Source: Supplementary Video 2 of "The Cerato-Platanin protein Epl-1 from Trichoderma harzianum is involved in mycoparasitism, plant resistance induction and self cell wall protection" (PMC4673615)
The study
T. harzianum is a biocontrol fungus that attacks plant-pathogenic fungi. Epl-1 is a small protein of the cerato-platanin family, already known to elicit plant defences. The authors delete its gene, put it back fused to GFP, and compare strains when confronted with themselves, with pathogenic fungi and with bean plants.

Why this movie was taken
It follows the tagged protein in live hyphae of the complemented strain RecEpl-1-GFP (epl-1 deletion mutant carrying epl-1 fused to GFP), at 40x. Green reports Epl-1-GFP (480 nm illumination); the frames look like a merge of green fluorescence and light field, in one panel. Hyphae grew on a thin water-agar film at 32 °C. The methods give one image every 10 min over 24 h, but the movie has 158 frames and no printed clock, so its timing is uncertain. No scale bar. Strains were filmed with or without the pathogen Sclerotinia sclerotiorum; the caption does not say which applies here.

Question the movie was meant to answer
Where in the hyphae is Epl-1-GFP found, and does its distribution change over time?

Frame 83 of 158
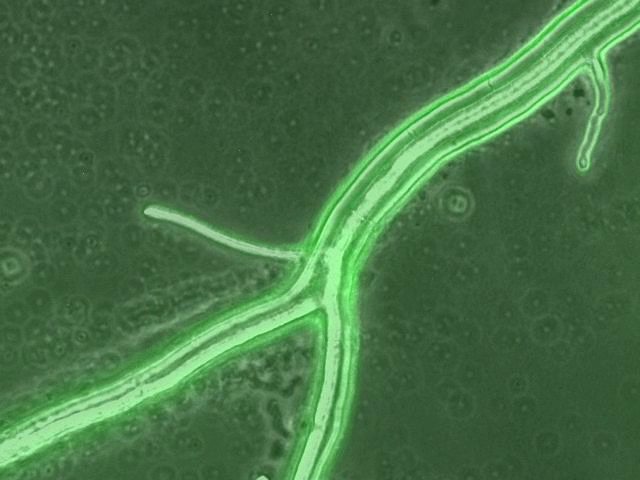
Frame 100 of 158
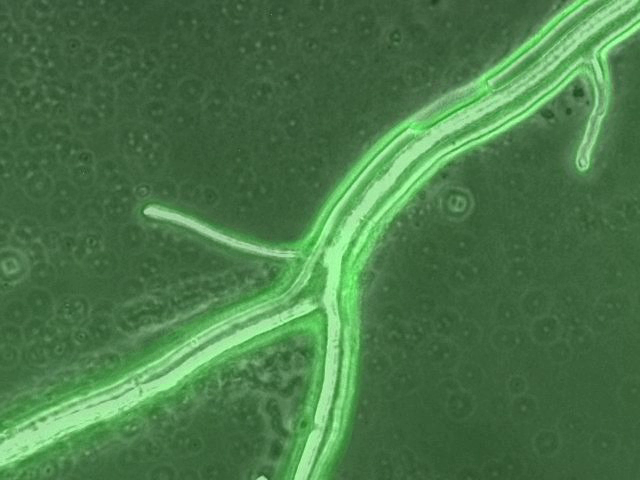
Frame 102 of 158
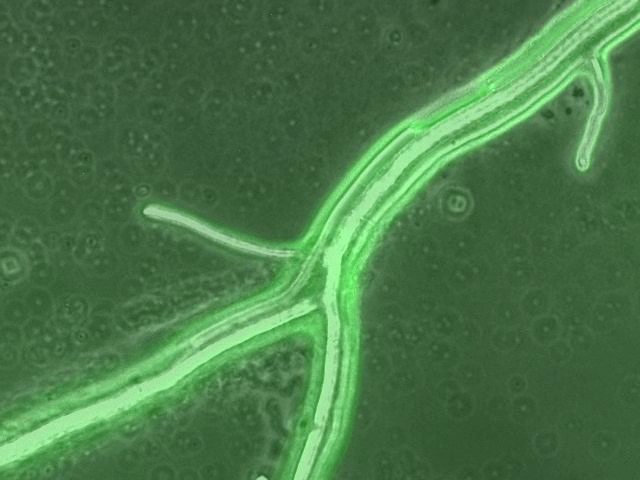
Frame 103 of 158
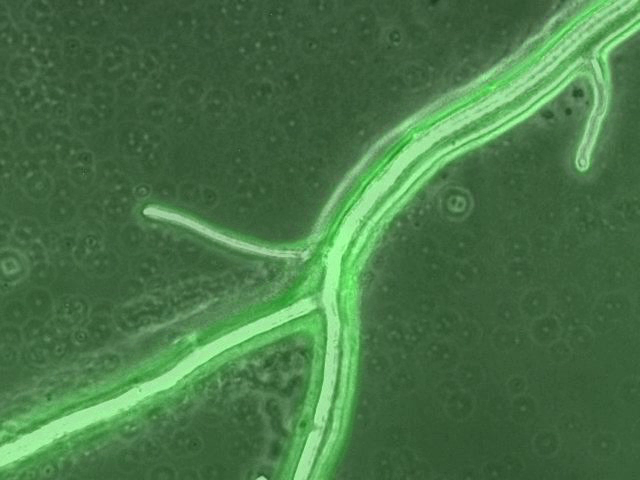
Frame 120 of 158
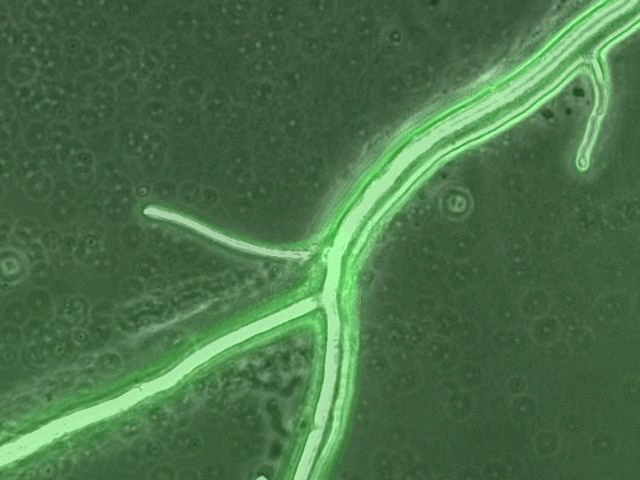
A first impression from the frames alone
One hypha dies compartment by compartment while touching neighbours survive. Seen: one stretch turns streaky at frame 99 and is an empty ghost by 100. Further stretches fail at 102 and 103, each ending at a pre-existing cross-line. Parallel hyphae in contact with it stay filled to frame 158. Known: septal pores can be plugged in related fungi. Inference: the cause acts within one hypha rather than through the shared medium. Candidates are ageing, programmed or incompatibility-type death, light damage or a local wall defect. The background does not predict hyphal death in an unattacked Epl-1-GFP strain.

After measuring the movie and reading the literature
One fungal thread collapses cell by cell
In one filmed bundle of fungal threads lying side by side, all four visible cells of one thread collapse within five movie frames, each collapse stopping at a cross-wall, while the threads touching it show no such collapse; why it happens is untested.

What cannot be tested comes first. There is no death stain, septal marker, species marker, unlit control or second event, so the cause of what follows is unknown, and everything concerns one hypha in one field.

That hypha, at the outer edge of a bundle, collapses in steps, and each step takes a whole stretch between cross-lines. In the 40x movie B goes at frame 99, A and D at 102, C at 103: 4 of 4 visible stretches. The changes are 20-33 grey levels against a usual 4-5. Two of two measured neighbouring bands do not collapse; they change by at most 6.5 levels at those frames, although the same measure registers film-wide jumps in them. The image is steady to 0.4 px. Fine contrast falls for good in A, B and C but hardly in D, and mean brightness falls lastingly only in part of C and in D. The collapse therefore rests on the jumps and images together, not on one intensity value.

The paper's only other movie is the same field at 20x. It shows the same steps and adds an upper stretch at 107 and, less surely, a lower-left one at 111. It is not a replicate.

How did failure travel? Four of the five later failures had an already collapsed neighbour, as expected if damage spreads along the hypha. One, D, failed a frame before the stretch beside it. This hints at a weakness of the whole hypha but is a single exception. Particle movement in this hypha also faded before the collapse, but focus changed as well.

The best reading is lysis of one weakened hypha, with septa holding for a few frames. Plugged pores are inferred. The first reader's premise that the strain was unattacked is not established: the paper says these videos were taken in the presence of S. sclerotiorum, and a similar green signal argues only weakly against a prey hypha.

In the passages and figures examined (Figs 2, 3, 4; Supplementary Fig. 7; supplement text) the paper does not report the collapse. Its Fig. 2B arrow for wall and vesicle signal appears, by eye, to point at this hypha while intact, so some of the described flow may come from a hypha that later failed.

Protection of neighbouring cells by septa after one is lost is well known, including in Trichoderma. What remains is one example, with no known imposed injury, of serial collapse confined to one hypha among spared neighbours.

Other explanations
1. Optical, focus or display artefact: 0.04. Against: both objectives, drift 0.4 px or less, neighbours do not collapse, outline does not return. For: lasting mean-brightness change is absent in A, B and C1.
2. The hypha is Sclerotinia prey, or is under attack: 0.2. For: the paper ties these videos to the presence of S. sclerotiorum; 32 °C is warm for it (established knowledge); secreted Epl-1-GFP could coat another wall. Against: caption and Fig. 2 call the hyphae RecEpl-1-GFP; its green minus red (72-96 at frame 42) is like the neighbours' (72-80); no coiling seen. Saturation and halo make this weak.
3. Local wound or burst spreading as septal plugs fail one after another: 0.25. For: 4 of 5 later failures had a collapsed neighbour. Against: D, 1 of 5.
4. Light or heat from repeated 480 nm flashes as a contributor: 0.15. All hyphae were lit, so it cannot alone explain one failing. No unlit control.
5. Incompatibility-type death after fusion: 0.05. Septum-bounded death would fit; no fusion seen.
These overlap (a weak hypha may also be wounded or light-stressed), so they need not sum to 1.

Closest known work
Nearest: PMC10023807 (opened, passages). Aspergillus oryzae: after hyphal tips burst, the flanking cell is protected by septal plugging. Same: loss of one compartment stops at a septum. Differs: imposed hypotonic shock, tip cells, no later serial collapse in the passages read.
PMC12069525 (opened, passages). Trichoderma reesei: Woronin bodies seal septa after laser injury. Same: genus and barrier. Differs: imposed injury, growing hyphae.
PMC13170347 (opened, passages). T. harzianum: QID74 shields the wall from its own chitinase. Same: species, self-lysis idea. Differs: added enzymes, no time-lapse in the passages read.
Abstract only, not opened: PMC5519613 (A. niger compartments after dissection), PMC3271119 (incompatibility in Colletotrichum), PMC12884456 (drug-induced hyphal lysis).
Left as new: one instance, without imposed injury known to us, of serial collapse along one hypha with contacting hyphae spared.

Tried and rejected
- Drift, repeated frames and illumination jumps as the cause: rejected.
- Mean brightness as a death measure: inconsistent between stretches; not used as main evidence.
- Retained or released GFP after lysis: not claimed; green minus red moves in opposite directions in different stretches and includes neighbours' glow.
- Frame decorrelation as a motion measure: depends on focus; replaced by a temporal-median residual, itself not free of focus.
- Left-tip threshold test: void.
- Shrinkage before collapse: no reliable trend.
- Septa bulging into the collapsed stretch: suggestive, not measured.
- Bands of debris present from frame 1: could be older ghosts or agar tracks, undecided.
- Width to tell the two fungi apart: impossible without a scale bar.
- The statement that the whole hypha was predisposed: narrowed after counting 4 of 5 against 1 of 5.

